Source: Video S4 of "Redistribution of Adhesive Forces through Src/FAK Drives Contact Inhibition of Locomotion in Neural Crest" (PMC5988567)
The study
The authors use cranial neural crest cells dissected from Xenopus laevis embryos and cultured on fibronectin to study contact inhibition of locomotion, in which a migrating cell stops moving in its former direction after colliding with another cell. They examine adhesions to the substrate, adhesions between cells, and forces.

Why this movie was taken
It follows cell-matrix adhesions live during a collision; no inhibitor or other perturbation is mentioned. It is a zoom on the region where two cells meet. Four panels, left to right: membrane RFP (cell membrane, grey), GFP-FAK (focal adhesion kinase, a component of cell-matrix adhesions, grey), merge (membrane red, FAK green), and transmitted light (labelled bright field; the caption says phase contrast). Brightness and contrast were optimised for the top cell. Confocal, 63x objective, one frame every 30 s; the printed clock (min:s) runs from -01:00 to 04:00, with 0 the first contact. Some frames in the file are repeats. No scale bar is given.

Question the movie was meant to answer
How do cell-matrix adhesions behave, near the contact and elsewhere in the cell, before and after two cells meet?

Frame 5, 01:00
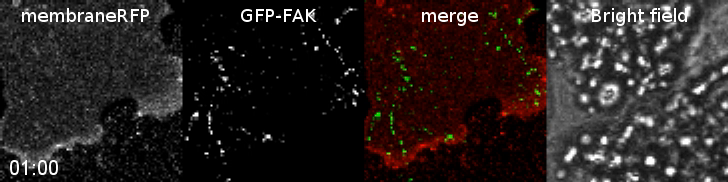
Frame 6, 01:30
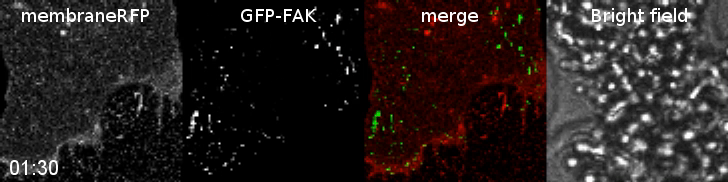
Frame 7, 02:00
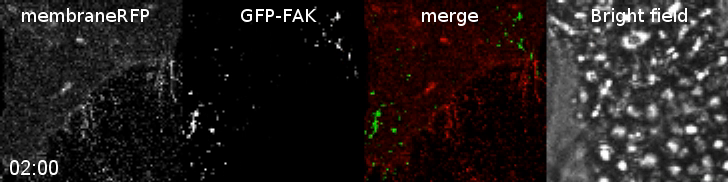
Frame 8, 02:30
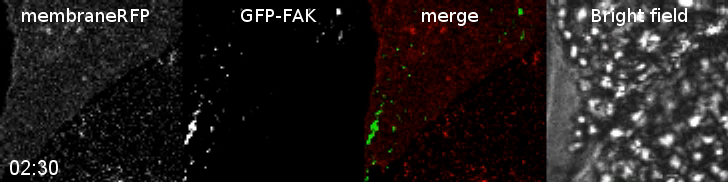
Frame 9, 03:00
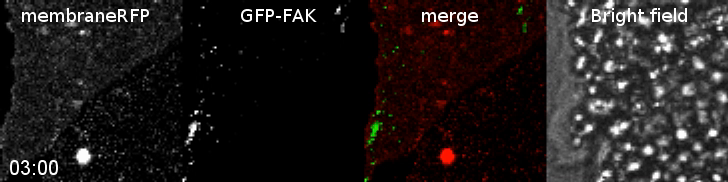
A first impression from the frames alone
A large adhesion grows on the free flank while contact and interior adhesions disappear. Seen: a GFP-FAK cluster near the free margin enlarges from 01:00 to 01:30 and lengthens into a streak by 02:30, holding its place on the substrate. Over the same period the older parallel flank adhesion further inside beads and disappears, and the lamella interior empties. Inference: anchorage is handed from inner and contact adhesions to one outer site, by load transfer or by recruitment of freed FAK. This would turn local loss at the contact into asymmetric traction that could steer the cell away. Known from other neural crest work cited in the notes: large adhesions lie at free edges (PMC4552721).

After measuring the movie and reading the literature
Side adhesion grows while collision-site adhesions fade
In one filmed cell that collided with another, the footholds near the collision vanished while one foothold on its free side formed, grew for about two minutes and then shrank; the authors had already marked this same foothold, and nothing in the film shows that its growth was caused by the loss of the others.

Colliding neural crest cells lose their grip on the substrate near the contact. The reader noticed one adhesion enlarging on the free flank of the upper cell meanwhile, and proposed that anchorage is handed to it. The test that this needs, traction or FAK tracking in the same cell, does not exist here.

The observation holds, for one adhesion in one cell. Nothing is at the site up to first contact. Puncta appear at 00:30 and FAK area climbs from 1.2 to about 4.0 um2 by 02:30-03:00. The older inner flank adhesion dwindles, near-contact FAK falls from 120 px to 0 and interior FAK from 366 to 31 px by 03:00. The site's share of visible FAK goes from 7% to 64%. The reader missed that the seed is earlier and that the growth reverses, with half the area lost by 04:00. Frames 12-22 repeat the first eleven.

The cause is untested. The site gained its first 64 px while near-contact adhesions were still increasing, so it did not start as a response to their loss. It arose in a strip of membrane that had just advanced sideways. The inner adhesion grew even faster, by 106 px, in the interval ending at first contact. That comparison is imperfect: contact may have begun within that interval, and in the one interval wholly before contact no object gained more than 33 px, about half the outer object's best of 63 px. The outer object's largest step also coincides with the steep interior loss, and it brightened after the margin stopped advancing. Load transfer therefore stays open at about 15%. Against it, the paper's Src and FAK inhibitors keep adhesions at the contact without changing adhesions or traction at the free edge (Figs 5D,E and 7B). Ordinary maturation at a free margin spared by contact-confined disassembly is likeliest (about 70%).

No other movie can replicate it: 0 of 4 opened follow an unperturbed FAK-labelled collision. Stills of a second collision (Fig 3A) show free-flank adhesions remaining at 2 min.

The authors have already identified this object. An asterisk marks it from 01:30 to 04:00, the legend says such peripheral adhesions persisted, and Fig 2A prints it. The paper plots free-edge over contact polarity and argues that redistributed force drives separation. Earlier work places large, tense adhesions at free edges (PMC4552721).

What remains new is a detail: the marked adhesion forms after contact, grows and declines, where the legend says only that it persisted. One event does not make a hand-over. Low interest.

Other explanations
1. Load transfer to the flank (about 15%). For: the outer object's largest step (01:00-01:30, +63 px) coincides with the steep interior loss (243 to 83 px); faster than anything in the one wholly pre-contact interval; brightening after the margin stops; in the plots free-edge traction is about 11 Pa in contacting cells against about 6 Pa in single cells (Fig 1D,G). Against: the seed precedes contact loss; the site shrinks after 03:00 though contact adhesions stay absent; free-edge adhesion size (Fig 5D,E) and traction (Fig 7B) do not change when contact adhesions are retained. 2. Recruitment of freed FAK (about 5%). For: timing. Against: site gains 27k while the rest loses 99k, no further gain with later loss; weak test because the display is clipped and cytosolic FAK is invisible. 3. Local focus change or lifting of the yolk-rich interior (about 10%, most likely contributory). For: single plane; yolk covers the emptied area; interior RFP falls from 55.6 to 23.8 over the movie. Against: RFP beside the outer site falls similarly (49.3 to 20.6 from 00:30; interior 39.0 to 23.8), so no selective lifting is seen; the paper finds contact loss in 15 cells. 4. Bleaching: mmc4's adhesion-rich head loses about a third of its signal over nine intervals; it cannot cause growth but may cause part of the late decline. 5. Repeated frames: excluded.

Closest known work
Nearest: PMC5988567 (source, opened): same adhesion, marked and said to persist; same idea that asymmetric adhesion and traction drive separation. Left as new: only that this one adhesion forms after contact, grows and declines. PMC4552721 (opened): Xenopus neural crest explants have large dynamic FAK-GFP adhesions, high traction and vinculin tension at free edges; no followed collision in the parts read. PMC2684528 (opened): new adhesions hold protrusions at the front while rear adhesions are disassembled; other cells, no collision. PMC11217342 and PMC5482063: search results only, not opened.

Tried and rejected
Claim that equal or faster growth occurs strictly before contact: withdrawn after object tracking (best wholly pre-contact gain 33 px against 63 px). A fixed-size sliding box gave +69 px for that interval, but a box pools several objects and new cell area entering it. Threshold dependence: rise and fall at 30, 50 and 100. Bleaching or whole-field focus as cause of growth: wrong sign. FAK conservation: gain 27k against loss 99k, weak because clipped. Selective interior lifting: not seen in RFP (weak test). Ablation movies as growth controls: unusable. Automatic yolk boundary: unreliable before frame 7; automatic margin below y=130: confounded by crop and clock text.

